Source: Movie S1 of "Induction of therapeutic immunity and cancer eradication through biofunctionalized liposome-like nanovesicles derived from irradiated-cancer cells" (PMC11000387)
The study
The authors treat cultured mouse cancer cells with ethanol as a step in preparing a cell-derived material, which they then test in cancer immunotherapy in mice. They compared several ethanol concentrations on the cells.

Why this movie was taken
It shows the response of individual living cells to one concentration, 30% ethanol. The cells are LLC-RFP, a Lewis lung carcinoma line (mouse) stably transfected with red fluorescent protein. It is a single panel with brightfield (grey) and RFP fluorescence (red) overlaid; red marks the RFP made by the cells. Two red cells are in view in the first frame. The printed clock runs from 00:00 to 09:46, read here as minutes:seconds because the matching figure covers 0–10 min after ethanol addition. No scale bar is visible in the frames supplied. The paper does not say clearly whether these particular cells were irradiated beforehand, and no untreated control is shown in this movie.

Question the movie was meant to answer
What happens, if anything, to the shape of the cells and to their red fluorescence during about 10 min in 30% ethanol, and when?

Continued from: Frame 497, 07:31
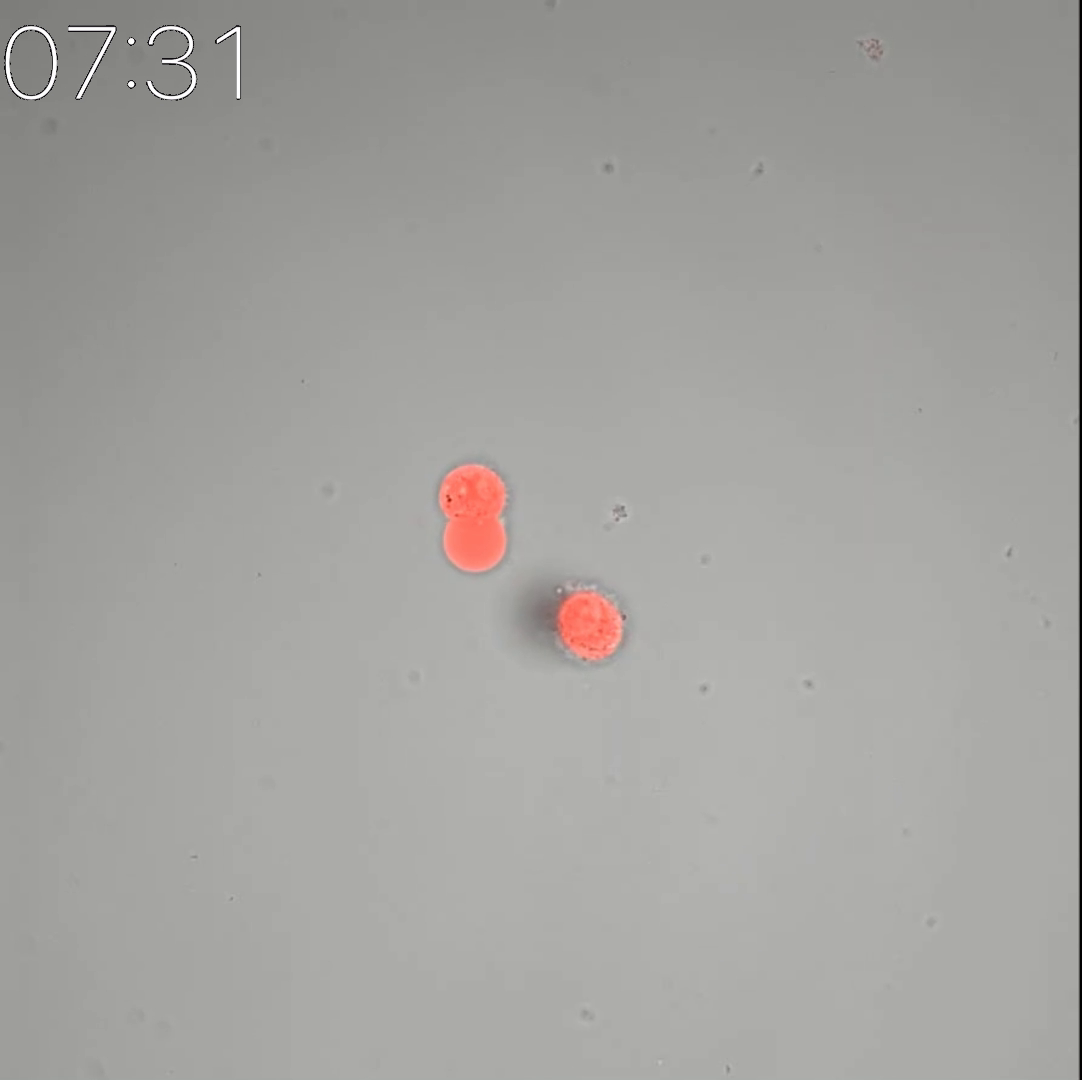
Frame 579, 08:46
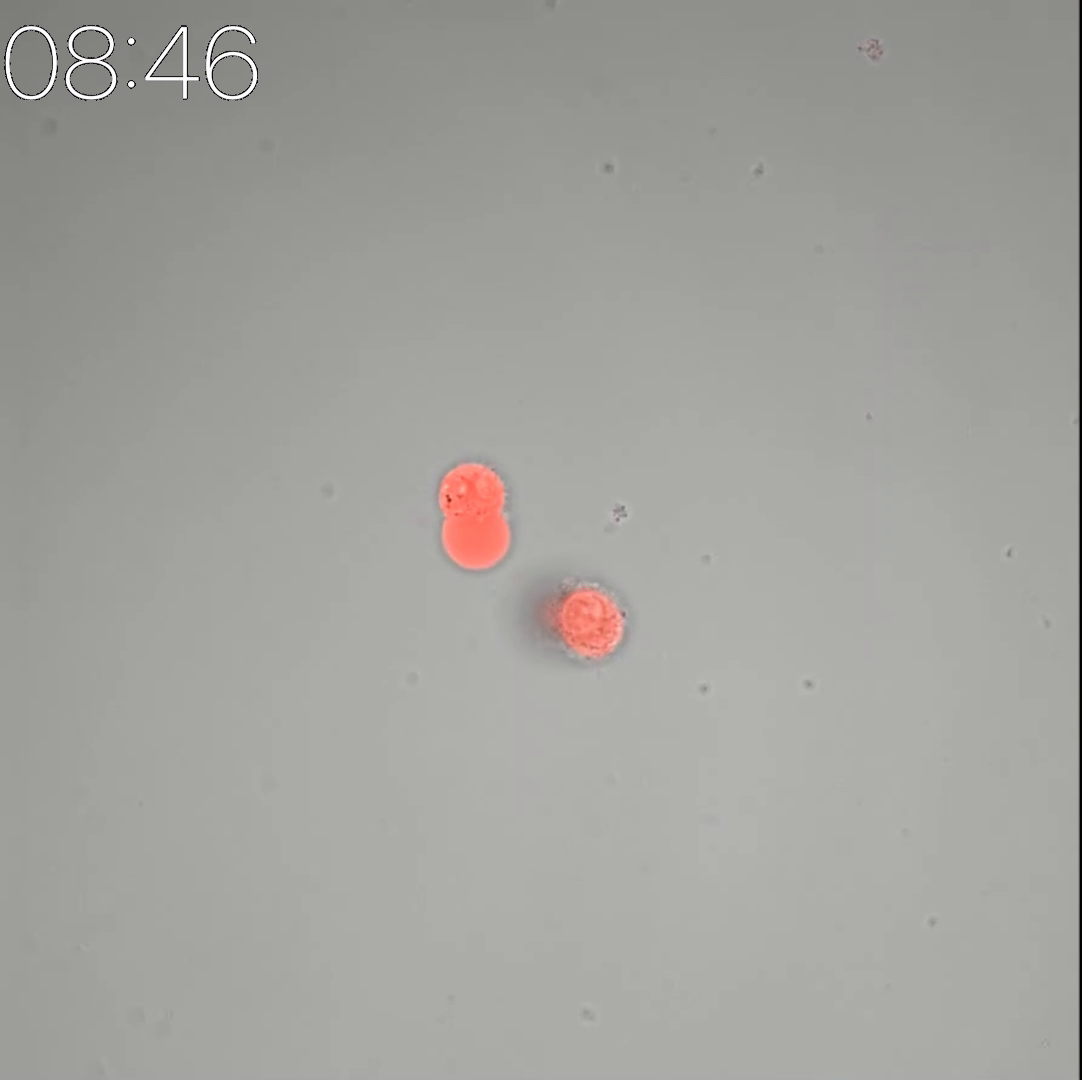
The lower carcinoma cell is now probably losing RFP through a local breach in its membrane. A diffuse RFP plume is a trace by about 08:00, plain by 08:16 and stronger with each later image, brightest at the cell edge where the larger bleb had stood and fading into the shadow. At the same time the body dims and its internal structures show more contrast, as expected if soluble RFP drains away and leaves denser material behind; the shadow itself thins. The one-sided plume argues against uniform permeabilisation. RFP filling an out-of-focus bleb could look similar, but either way some RFP remains mobile, which weakens my idea that ethanol had already set this cytoplasm. The shadow may mark an earlier weak site, now passing protein as well.

The upper cell stays sealed to RFP, with a sharp edge and no halo. Its bleb widens by about 7% and exceeds the body from about 08:16, while the neck broadens by about 13%. If the cell is symmetrical about its long axis, its total volume rises by about 5% until 08:16 and then levels off, so cortical yielding continues but water entry may be ending. The two cells' membranes are failing at different times under the same exposure.

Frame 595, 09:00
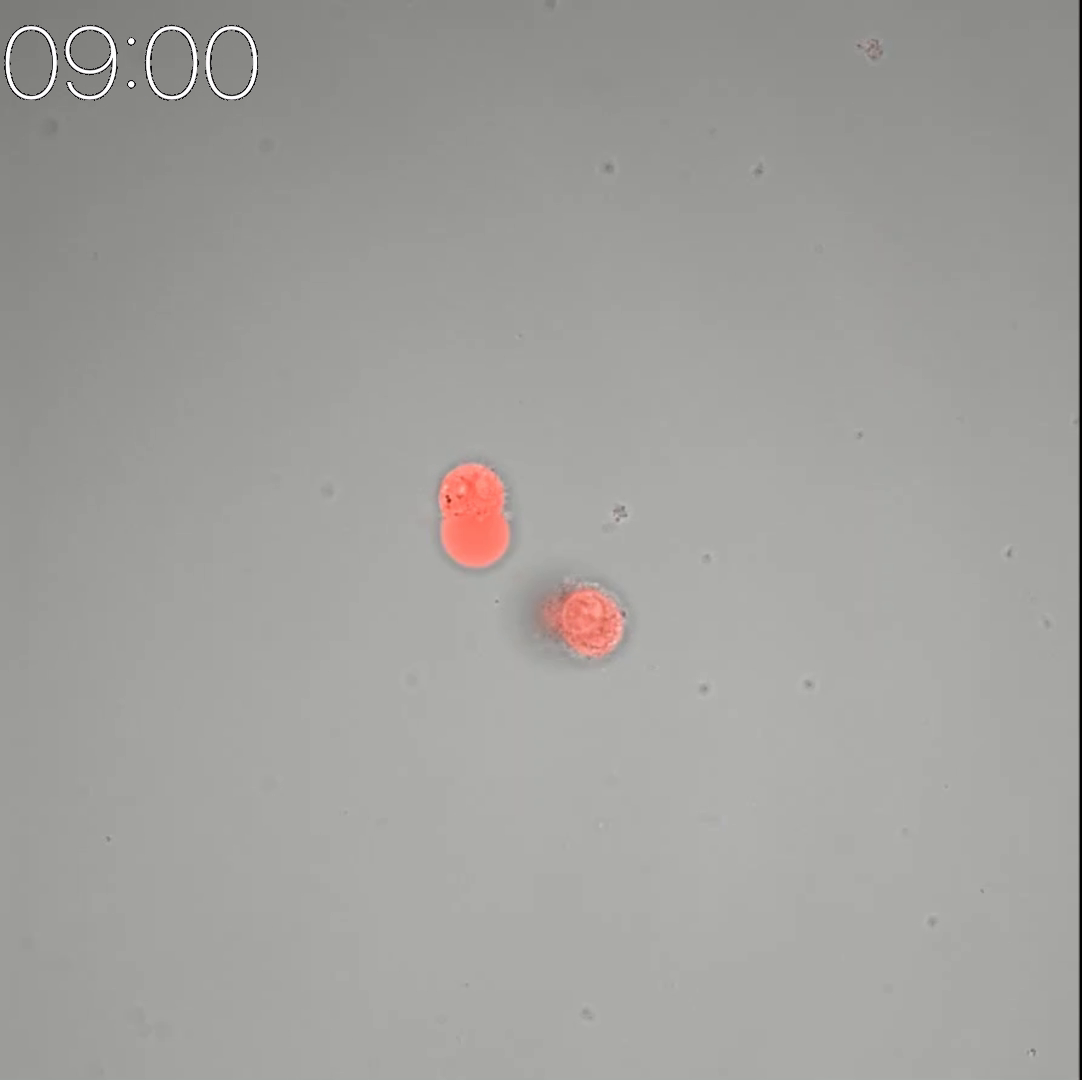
The lower carcinoma cell is probably extruding cohesive, RFP-bearing cytoplasm through its weak side, rather than only leaking soluble protein. Over 14 seconds the faint plume becomes a coarser, granular patch with a ragged outer edge, still confined to the part of the shadow next to the body. Free RFP should diffuse over a cell's width within seconds, so this persistence weakens my 08:46 reading of simple drainage. Ethanol-aggregated cytoplasm or a bounded bleb fits better, though steady leakage could also sustain a plume. The body's texture stays contrasted, and a large rounded compartment beside the patch, probably the nucleus, stands out more clearly; its surroundings may have lost protein or coagulated.

The upper cell's bleb has stopped widening, while its neck broadens slightly and the whole figure shortens by about 2%. The body and bleb are therefore probably merging as the cortical rim yields, with little net volume gain. RFP remains inside a sharp edge, so this membrane still holds protein.

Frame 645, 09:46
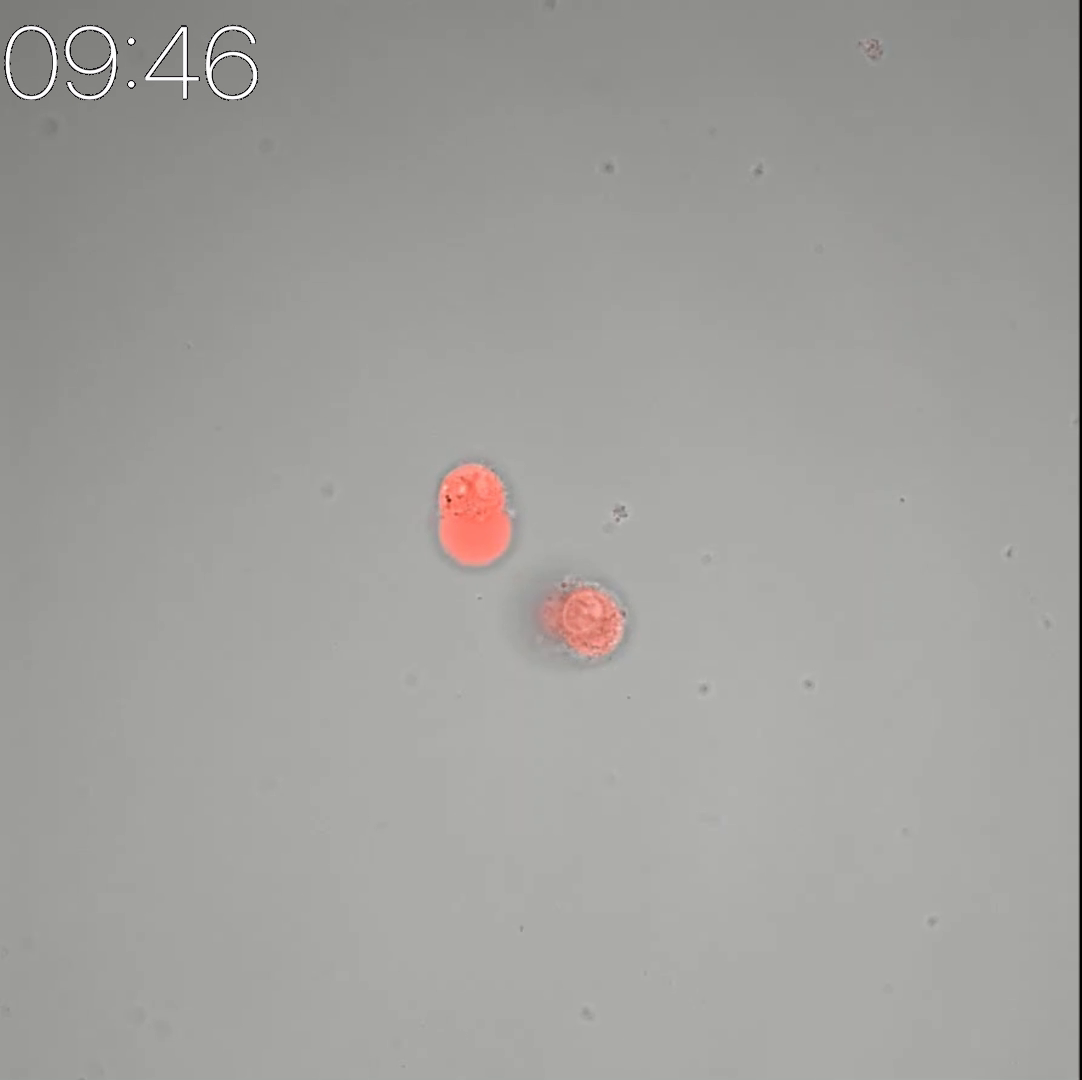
The lower carcinoma cell is losing RFP signal while keeping its solid framework, so soluble protein is probably escaping through a permeable membrane. Its body pales gradually, by roughly a fifth since 09:00, and the rounded compartment, probably the nucleus, gains a crisp rim. The granular patch stops growing at about 09:15 and then holds its signal, neither brightening nor fading as the body does. This partly restores the drainage I played down at 09:00: mobile RFP can disperse unseen while aggregated cytoplasm stays behind, although steady leakage could also feed a steady plume. Ethanol could also be denaturing RFP in place, but purified EGFP denatured in 70% ethanol and not appreciably in 50% (PMC6664058), so 30% may be too little. Bleaching alone is less likely, since the upper cell pales by only about 5%, though near-saturation could hide more there. The shadow thins further, suggesting that its contents are dispersing or leaving focus.

The upper cell's bleb widens again by 4–5%, the neck broadens and the whole cell shortens by about 3%, with no clear gain in total volume. Its two lobes therefore keep merging, probably as the cortical rim yields, inside a membrane that still shows no RFP leak. After nearly ten minutes, one cell is leaky and the other ballooned but apparently sealed to RFP.

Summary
A cell holds its shape through an actomyosin cortex bound to the plasma membrane, and an intact membrane retains soluble RFP. In 30% ethanol these two carcinoma cells lost shape control before any clear RFP leak was visible. Both stayed round at 01:17 and were about 3–5% wider by 02:31, probably through water entry. Blebs appeared from about 02:46 in the lower cell and 03:00 in the upper, probably where ethanol had weakened the cortex or its membrane attachment. All times are good only to about 15 seconds, the interval between new images.

The upper cell pushed RFP-rich, organelle-poor cytosol into one bleb that outgrew its body's width by about 08:16. Its neck broadened and the lobes began merging, with a sharp RFP edge to the end. If it was symmetrical about its long axis, its volume nearly doubled by then and levelled off.

The lower cell's two blebs were shrinking by 05:00 and gone by about 06:00, probably by retraction, beside a shadow present since about 04:00. RFP appeared plainly on that side by about 08:16, where the larger bleb had stood, and by 09:46 the body had paled and a probable nucleus stood out. Membrane leakage is the likeliest cause. RFP denaturation could contribute, though for EGFP even 50% ethanol caused little full denaturation (PMC6664058).

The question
The movie answers this partly. Shape clearly changes: slight widening by 02:31, blebs by about 03:00, and divergence by 06:17 into one ballooned cell and one without RFP-filled blebs. RFP redistributes into blebs while remaining cell-bound. Only the lower cell then loses signal clearly, with one-sided RFP outside its former edge from about 08:16 and a paler body at 09:46. The upper cell pales only slightly and shows no clear leak, though near-saturation could hide modest loss.

Two cells without an untreated control cannot prove that ethanol is the cause or give a typical timing. The movie also cannot separate leakage from denaturation, or show whether either cell is dead or fixed.

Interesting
First, the upper cell's bleb excludes its dark inclusions throughout, although RFP flows in freely. A remaining cortical or cytoskeletal mesh may sieve organelles at the neck. I am confident of the exclusion, moderately so of the mesh. Actin and membrane markers would test it, as would depolymerising actin beforehand.

Second, the lower cell's blebs vanish within about 15 seconds of each other, about two minutes before RFP appears plainly outside. Small pores may first release ions and pressure, then widen enough for protein; in fibroblasts, rising DMSO doses pass water and calcium before a larger dye (PMC3404987). My confidence is low, since contraction could also retract blebs. Small dyes and dextrans of graded size would reveal pore growth, and a myosin inhibitor would test contraction.

Third, neighbouring cells fail differently under apparently the same exposure. Cell-cycle stage, prior damage or cortical strength may set the outcome. The difference is clear, but its cause is unknown. Imaging many cells with a cell-cycle reporter and a membrane-impermeant DNA dye, with and without irradiation, would test this.

